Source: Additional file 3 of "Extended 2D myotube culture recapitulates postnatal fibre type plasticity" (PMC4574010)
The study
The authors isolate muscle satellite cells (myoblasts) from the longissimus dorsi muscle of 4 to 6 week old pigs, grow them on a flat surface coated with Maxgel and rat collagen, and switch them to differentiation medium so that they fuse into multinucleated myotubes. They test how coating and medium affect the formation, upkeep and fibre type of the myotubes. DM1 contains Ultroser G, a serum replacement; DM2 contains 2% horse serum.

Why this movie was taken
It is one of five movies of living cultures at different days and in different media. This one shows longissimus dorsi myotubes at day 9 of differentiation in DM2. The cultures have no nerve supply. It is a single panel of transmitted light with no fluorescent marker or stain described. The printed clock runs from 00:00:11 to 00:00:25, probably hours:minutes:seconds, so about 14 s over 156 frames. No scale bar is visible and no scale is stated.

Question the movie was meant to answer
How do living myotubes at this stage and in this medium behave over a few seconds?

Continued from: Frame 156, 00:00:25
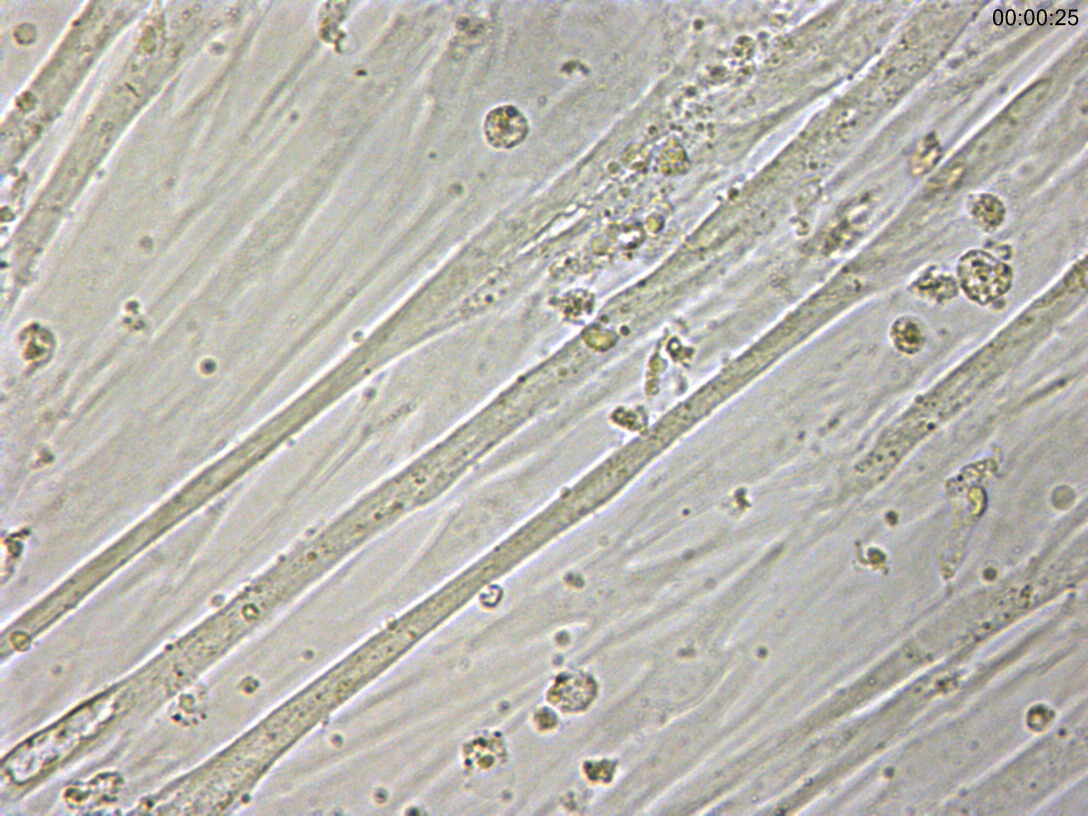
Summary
Pig satellite cells have fused into long, parallel myotubes lying over spindle-shaped mononucleated cells. Smooth tubes sit beside a vacuolated one and a blunt-ended one, so maintenance and probable degeneration coexist. Two systems contract throughout the film. One smooth tube twitches eleven times, at about 00:00:11, 12, 14, 15, 16, 17, 19, 20, 21, 23 and 24, with gaps of about 1 to 1.6 s (mean 1.3 s). Each time it jerks toward its splayed end within about 0.1 s and recoils in about 0.2–0.3 s, carrying an attached granular clump and a vesicle. The vacuolated tube and the tube leading into the vesicle-filled mass beat together fourteen times, about every 1.05 s, with roughly a quarter of that excursion. This speed fits actomyosin switched on by calcium release and off by calcium reuptake, probably by SERCA, although neither calcium nor voltage was measured. Without a nerve, the trigger must arise within the culture. Near the end, every cell shifts together, which fits a jolt to the dish or camera.

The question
The movie answers the question for this field. At day 9 in DM2, at least three myotubes contract spontaneously and repeatedly over seconds, in brief, fully relaxing twitches of steady size. The smooth tube fires irregularly, with no pause longer than about 1.6 s; the other two share a steadier rhythm and start within about 0.1 s of each other. Frame 43 (00:00:15) shows the clump and vesicle displaced toward the splayed end; frames 1 and 85 show them at rest. The blunt-ended tube shows no contraction. One field filmed for 14 s cannot give the proportion of active tubes in the culture or show whether the rhythms last. Without a comparison, it cannot show what DM2 contributes. Fibre type cannot be judged here.

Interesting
1. Two rhythms coexist side by side. The smooth tube's beats sometimes coincide with the pair's and sometimes fall midway between them, and neither moves when the other fires alone, so they are probably not coupled. I am confident of the independence, less of its cause. Calcium and voltage imaging over minutes, with tetrodotoxin to block sodium channels or ryanodine to disturb store release, could identify each trigger.

2. The vacuolated tube and the tube leading into the mass beat in step although different stretches move in opposite directions, so one mechanical pull does not explain it. They may be branches of one syncytium or electrically coupled neighbours; recordings from rat myotubes without neurons suggested such coupling, possibly through unfinished fusion [PMC5095645]. The synchrony is clear within the frame rate, its route unknown. Dye transfer or a gap-junction blocker would test it.

3. In the smooth tube, shortening is concentrated in the splayed end. Its base hardly moves, the stretch just above moves most, and displacement fades toward the far end, which is slightly stretched and may supply the recoil. Sarcomeres may be more mature there, or that end better anchored. I am fairly sure of the location, not of the reason. Staining α-actinin and adhesion proteins in the same tube would test it.

